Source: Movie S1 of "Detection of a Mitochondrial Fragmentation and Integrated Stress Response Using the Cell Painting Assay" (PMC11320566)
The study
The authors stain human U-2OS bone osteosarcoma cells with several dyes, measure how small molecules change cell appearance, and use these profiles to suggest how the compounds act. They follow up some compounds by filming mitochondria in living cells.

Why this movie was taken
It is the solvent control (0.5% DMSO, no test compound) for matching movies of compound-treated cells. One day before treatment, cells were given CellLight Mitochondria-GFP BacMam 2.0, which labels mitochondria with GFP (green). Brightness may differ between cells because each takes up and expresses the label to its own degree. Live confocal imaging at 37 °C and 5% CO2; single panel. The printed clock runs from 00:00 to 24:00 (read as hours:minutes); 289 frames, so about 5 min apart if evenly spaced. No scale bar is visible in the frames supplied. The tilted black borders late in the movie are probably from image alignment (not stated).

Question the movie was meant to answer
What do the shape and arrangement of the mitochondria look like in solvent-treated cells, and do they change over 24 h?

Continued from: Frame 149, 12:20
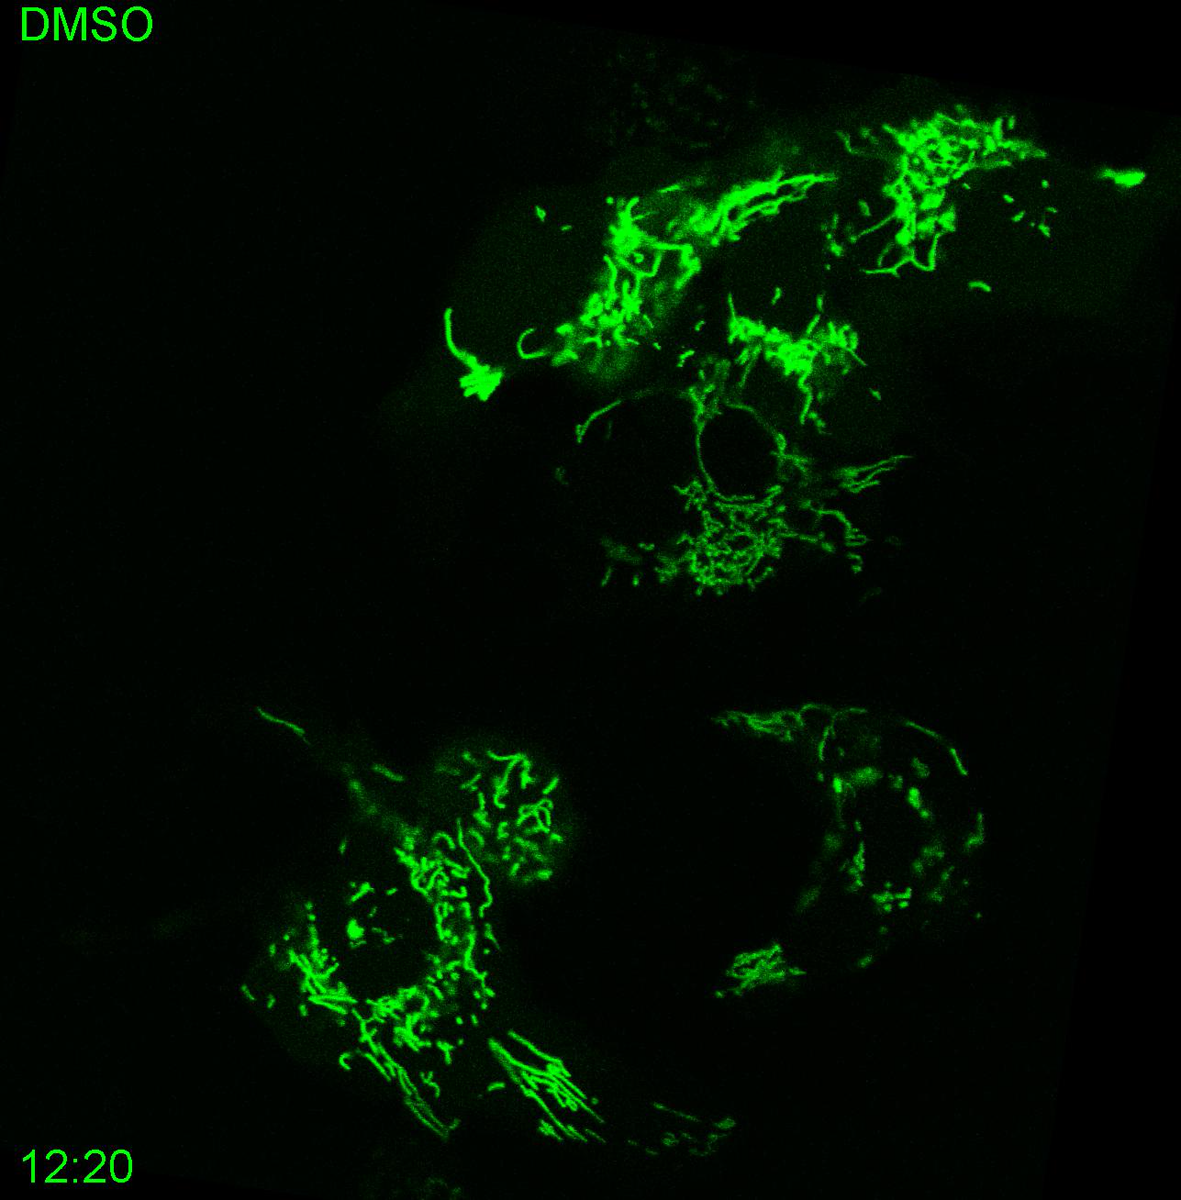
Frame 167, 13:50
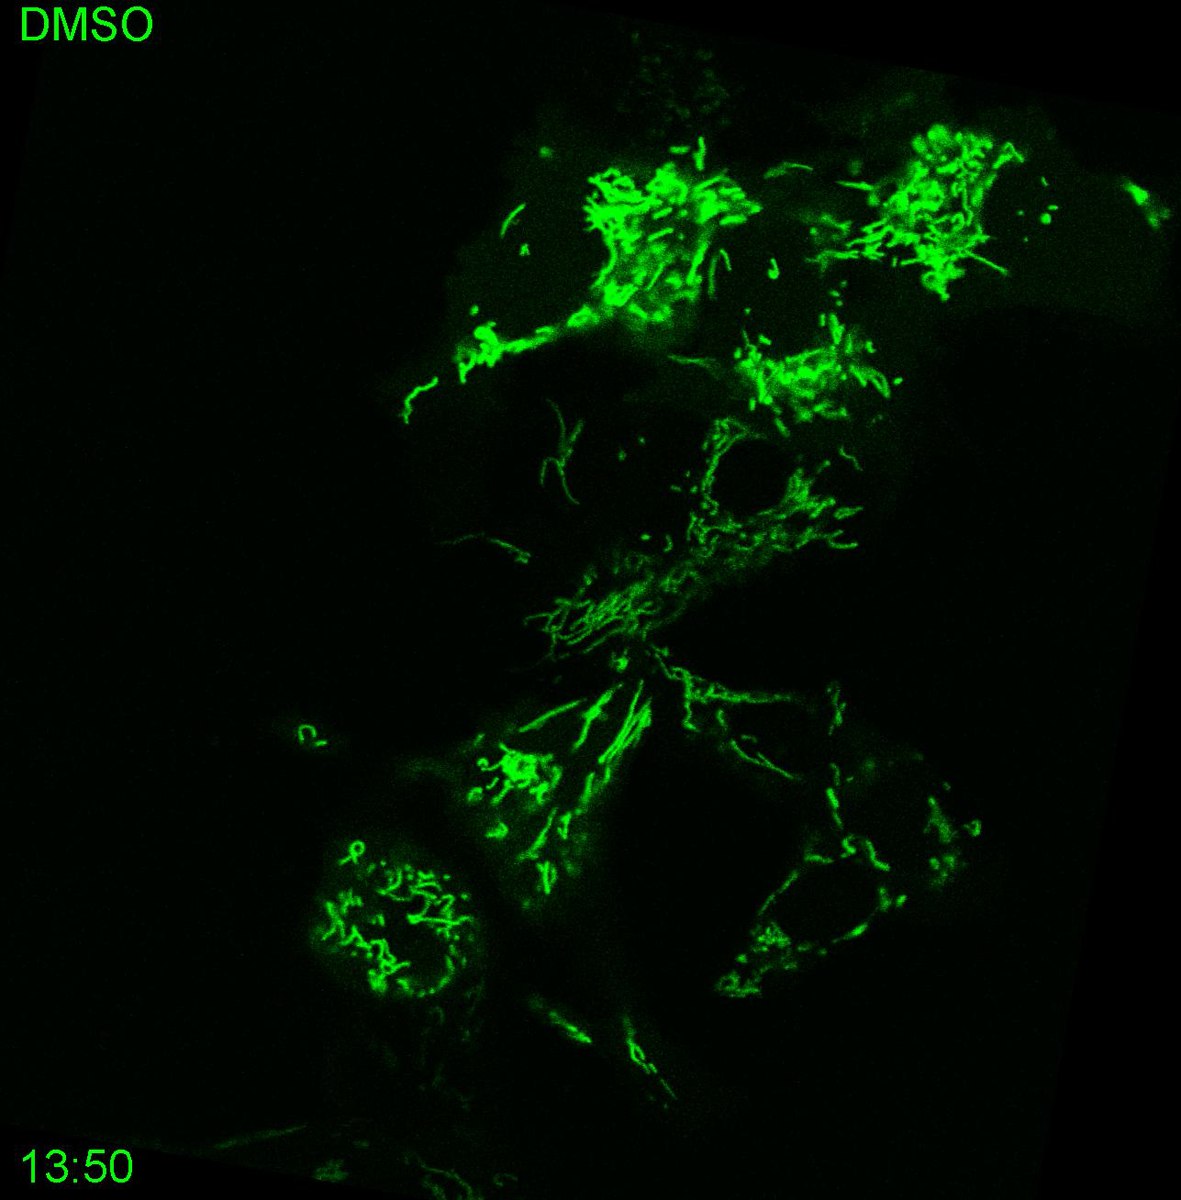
The right-hand lower cell divides. Most of its mitochondria leave focus by 12:50, and between 12:55 and 13:05 a cleft separates an upper and a lower lobe, each with its own mitochondria, about 45 minutes after the rounding began. The pair respreads together: by 13:35 mitochondria fill a pointed extension, and by 13:50 two clusters send long tubules into it. In other cells mitochondria re-elongate by fusion as cytokinesis ends [PMC8595210], so the short pieces at 12:20 were a passing mitotic form rather than damage.

The left-hand lower cell then follows the same course. Its downward process carries long parallel lanes at 12:50, narrows through 13:20 and shortens by 13:35. By 13:45 the cell is rounded, and at 13:50 it is a compact disc of short, curved mitochondria, with pieces remaining along the former tract. After its neighbour's division, mitotic entry is the likelier reading, although recoil of a retracting process could look similar.

The central cell and the upper end of the far-right group send tubules toward the respreading pair's tip, where protrusions probably meet. Above, the right-hand neighbour extends tubules around its nucleus from 12:50, then withdraws most between 13:35 and 13:50.

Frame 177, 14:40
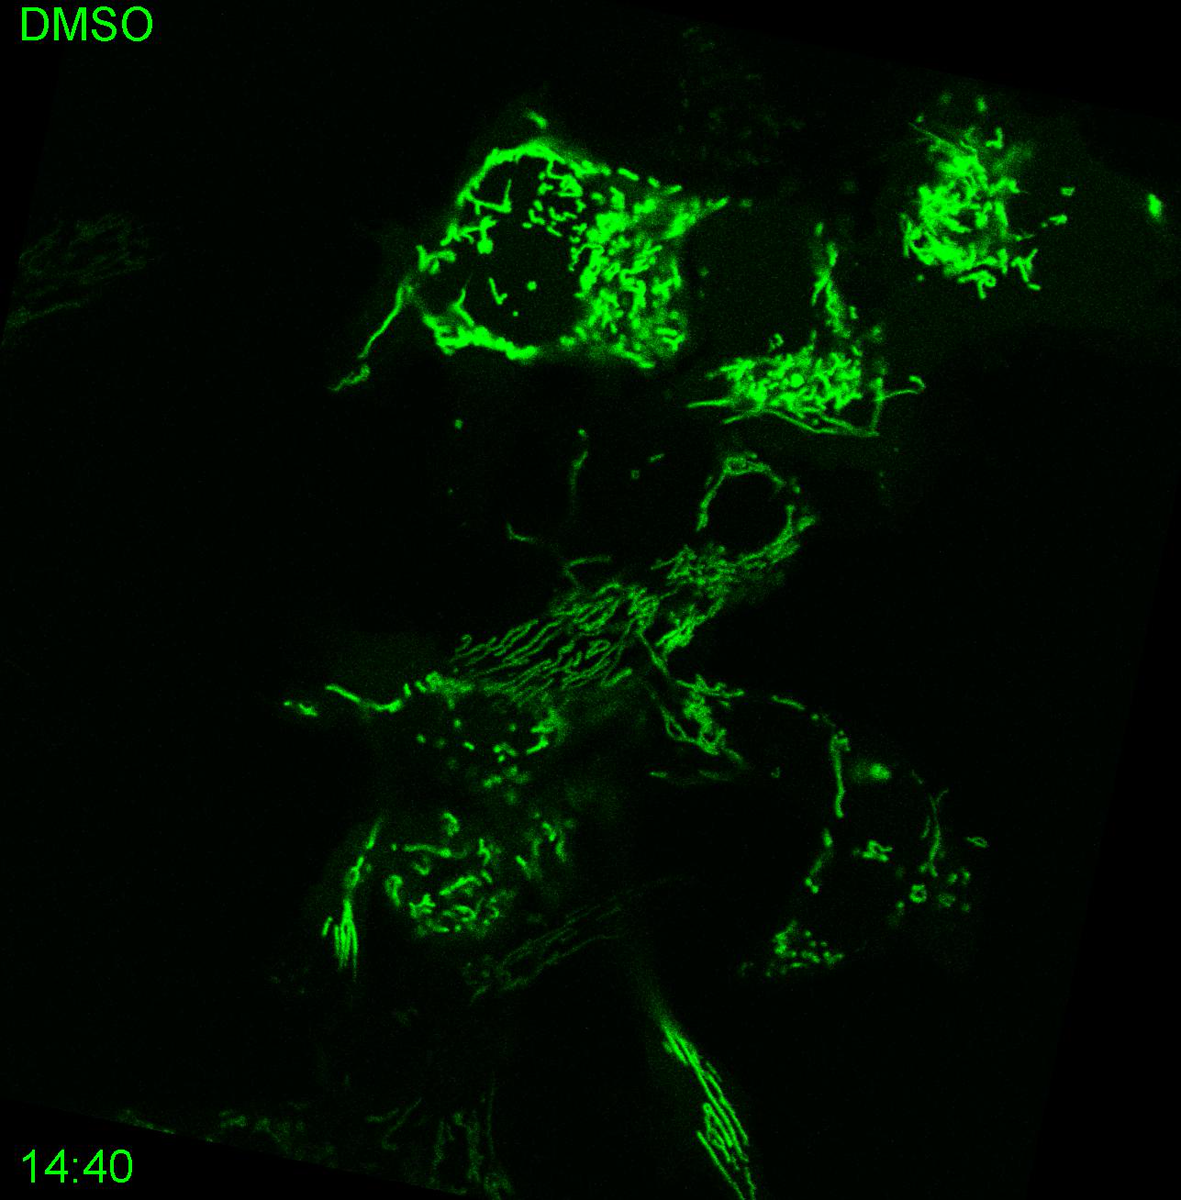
The upper left cell wraps its mitochondria around its nucleus in under an hour, turning a one-sided mass into a near-complete cage. Tubules curl over the nucleus by 14:05, reach its far side by 14:15 and form a bright rim by 14:40, probably carried along perinuclear microtubules as the cell changes shape. The central cell straightens its fan into long parallel strands, while the far upper right cell sends tubules toward its neighbour until 14:10, then withdraws them by 14:20.

In the lower group, the left-hand cell stays a rounded disc of short, curved mitochondria for the whole interval, so it has been round for about an hour, as expected for mitosis; no cleft is visible yet. A dark seam now separates its neighbour's two daughters. The upper one rings its nucleus with mitochondria by 14:10 and then shows scattered short pieces, while the lower one keeps a compact cluster. The downward tract fills with long parallel tubules and joins that lower daughter through a dim strip of cytoplasm, so it is a live process that probably belongs to it. The far-right group shows small rings, clumps and short pieces, but fragmentation remains local.

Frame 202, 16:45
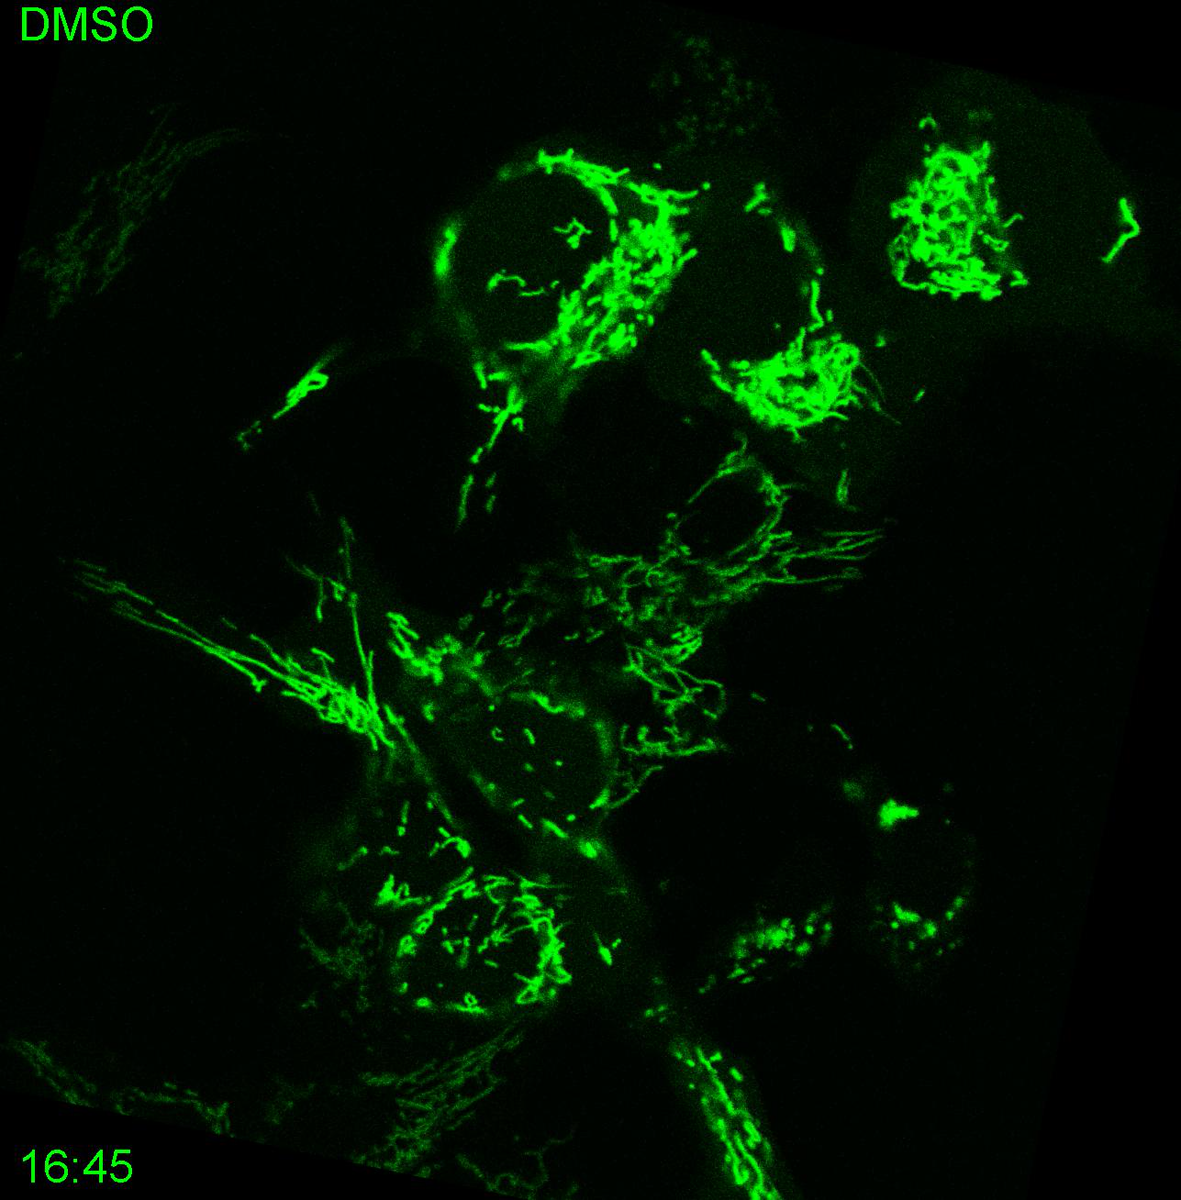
The left-hand lower cell divides. Its disc is still single at 15:05; by 15:10 a small compact disc lies below a second group of short mitochondria, about 85 minutes after the cell rounded. The daughters settle side by side by 15:40, and the lower one rings its nucleus with longer mitochondria by 16:45, consistent with fusion restoring the network. The group respreads strongly: tubules splay outward from 15:20, enter a narrow process by 16:05 and form a long parallel bundle by 16:45. In other U-2OS cells, mitochondria likewise align and spread outward at the end of mitosis, through Miro and Cenp-F on growing microtubule tips [PMC4538849].

The upper left cell completes its cage at 15:00–15:20, then thins its outer side as tubules enter a downward process, leaving a separate cluster in the older one. The central cell loosens its parallel fan after 16:05 and sends strands from the opposite side by 16:45, suggesting a polarity switch.

The far-right group comes apart into bodies of different form. One keeps only clumps beside a round clear space, and a second, separating by 16:45, holds short pieces, whereas a third beside the lower group keeps a mesh of long tubules. Fission has probably outpaced fusion in two of them.

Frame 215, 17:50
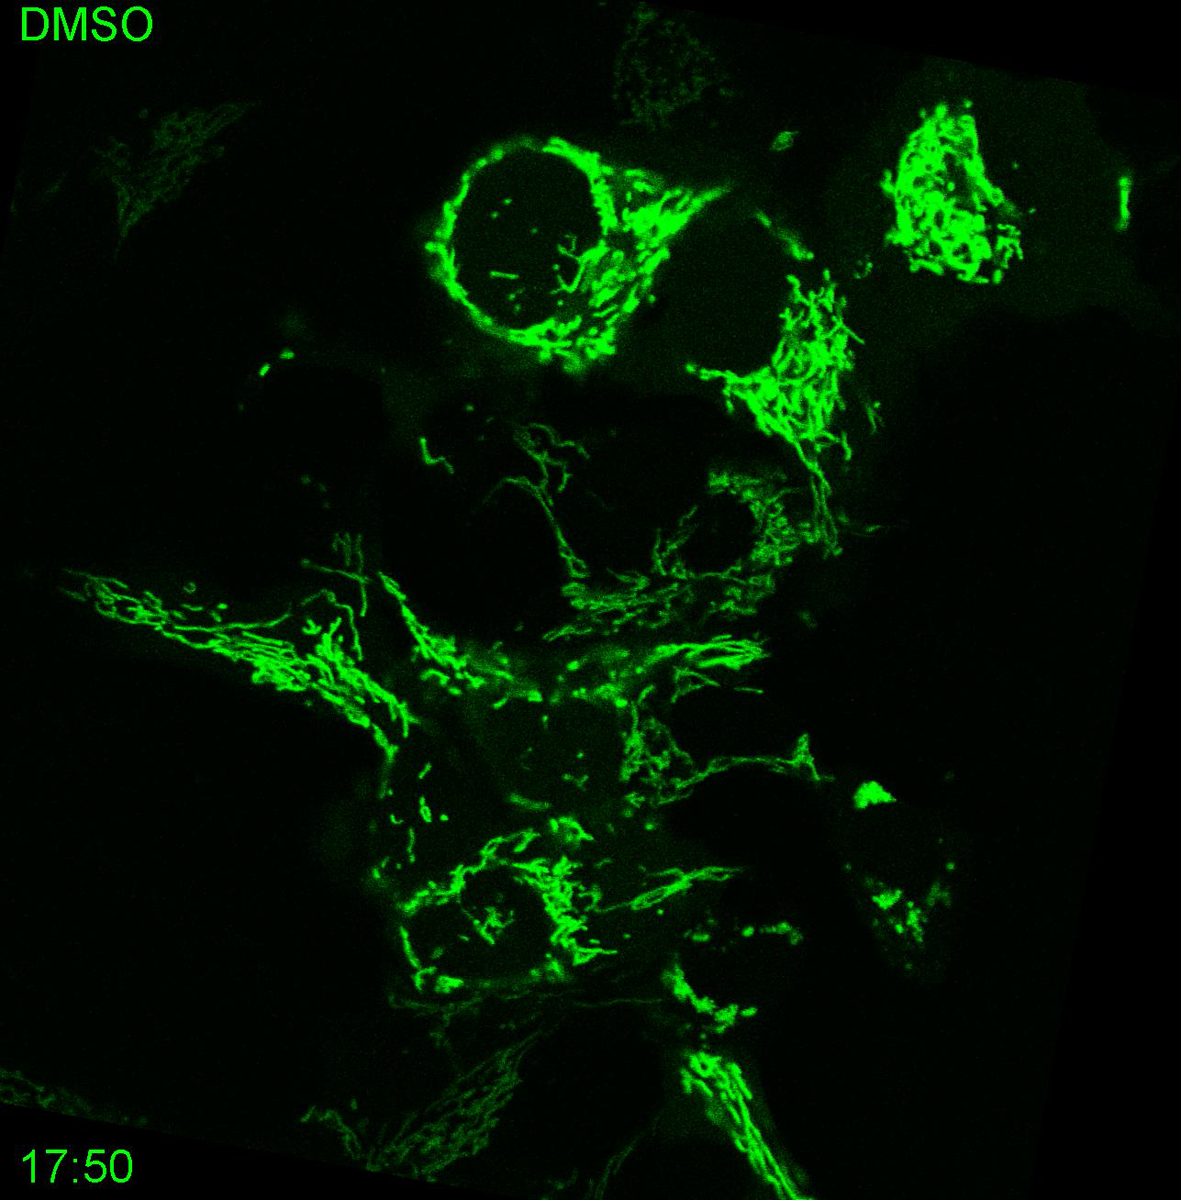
The cells swap one set of mitochondria-bearing processes for another, and the new ones fill with long tubules, so transport and fusion still appear competent under DMSO. The upper left cell largely empties its downward process by 17:50, after the tubules there had separated into a small cluster, and closes its perinuclear cage again from 17:30. Retraction probably returned some of these organelles to the body. Its right-hand neighbour spreads its crescent up the nuclear flank from 17:20 and drops long strands toward the central cell by 17:30.

The central cell extends a thin, branching arm from 17:05, probably along microtubules in a new protrusion, and loses its opposite strands by 17:50, so the polarity switch I suggested was temporary.

The lower group keeps its long bundle and starts another arm with straight tubules by 17:35. The detached far-right body carries its short mitochondria toward this group and reaches the downward bundle by 17:35, so it migrates as a separate cell. The tubular far-right body beside the group sends long tubules along a thin bridge toward the clumped one. Neighbouring bodies in the same field thus keep opposite forms, suggesting a cell-specific state rather than a shared effect of DMSO.

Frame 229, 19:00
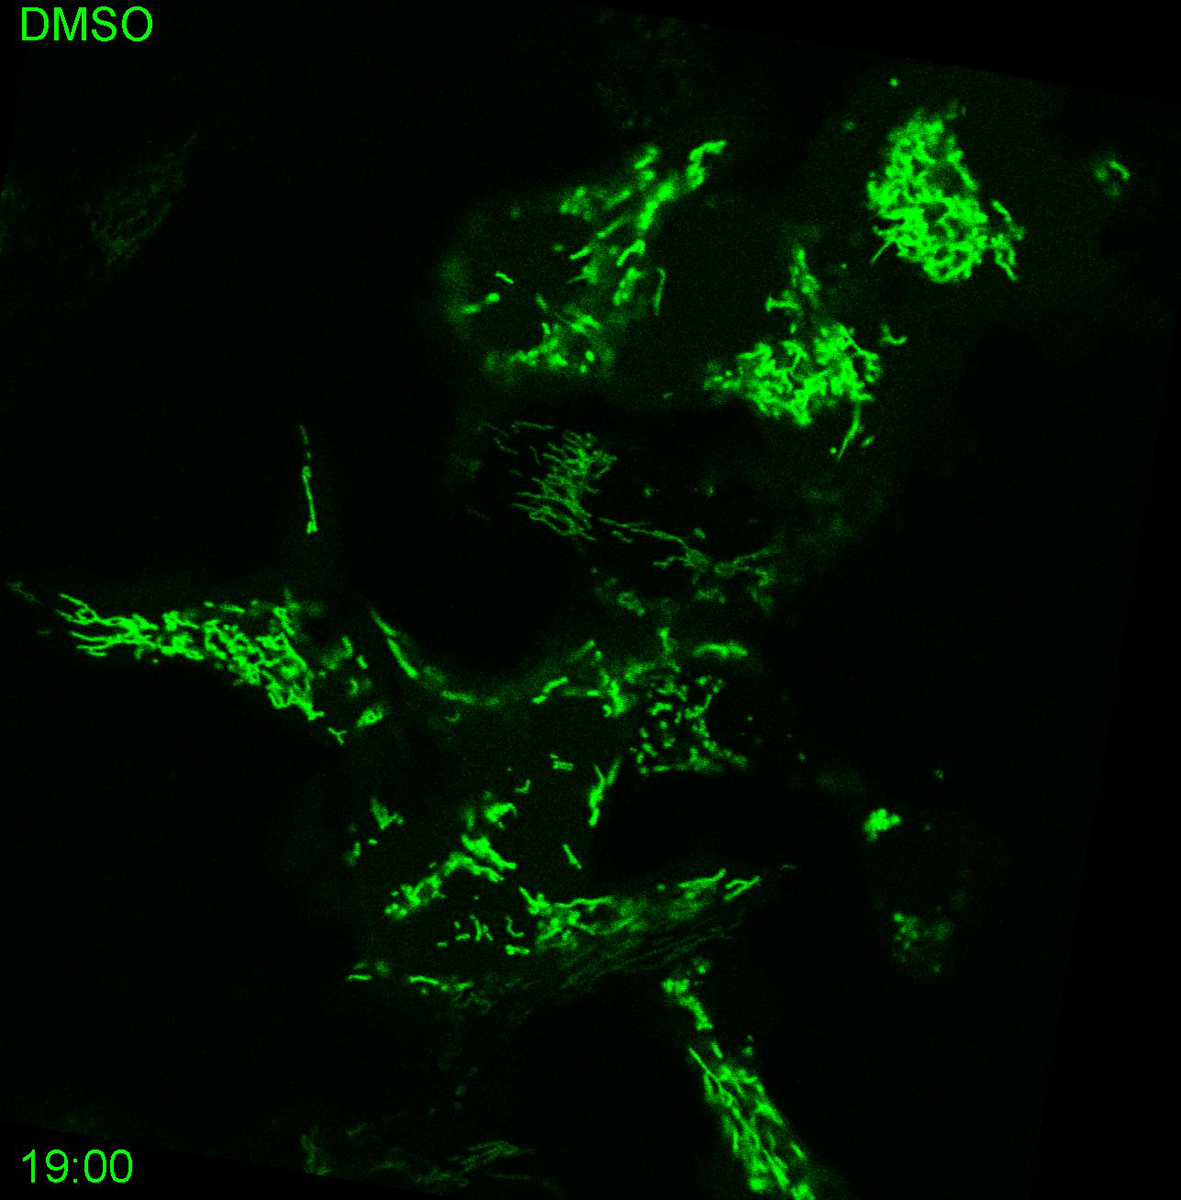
A small cell in the far-right group fragments its network in about 20 minutes while its neighbours stay tubular. Its mesh of long tubules and the arm toward the clumped body are intact at 18:35, broken by 18:45 and mostly sharp dots by 18:55–19:00. The dots stay in focus where the mesh had been, so fission explains them better than retraction or blur. The clumped body is unchanged, and a long mitochondrion nearby occupies a thin upward process, so the loss of tubules is still local under DMSO.

The central cell fills its branching arm until it ends in a brush of fine, near-parallel tubules, while the mitochondria around its small clear space fade into haze. Transport along microtubules probably supplied the arm, although the body also left focus. The right-hand neighbour withdraws its downward strands by 18:15, compacts, then sends tubules up its nuclear flank from 18:50.

The upper left cell's cage thins from 18:15. At 18:55–19:00 its outer rim blurs and the mitochondria shorten as the cell draws in. This resembles the start of rounding seen in the two lower cells, but blur prevents a firm reading. The downward bundle keeps its tubules.

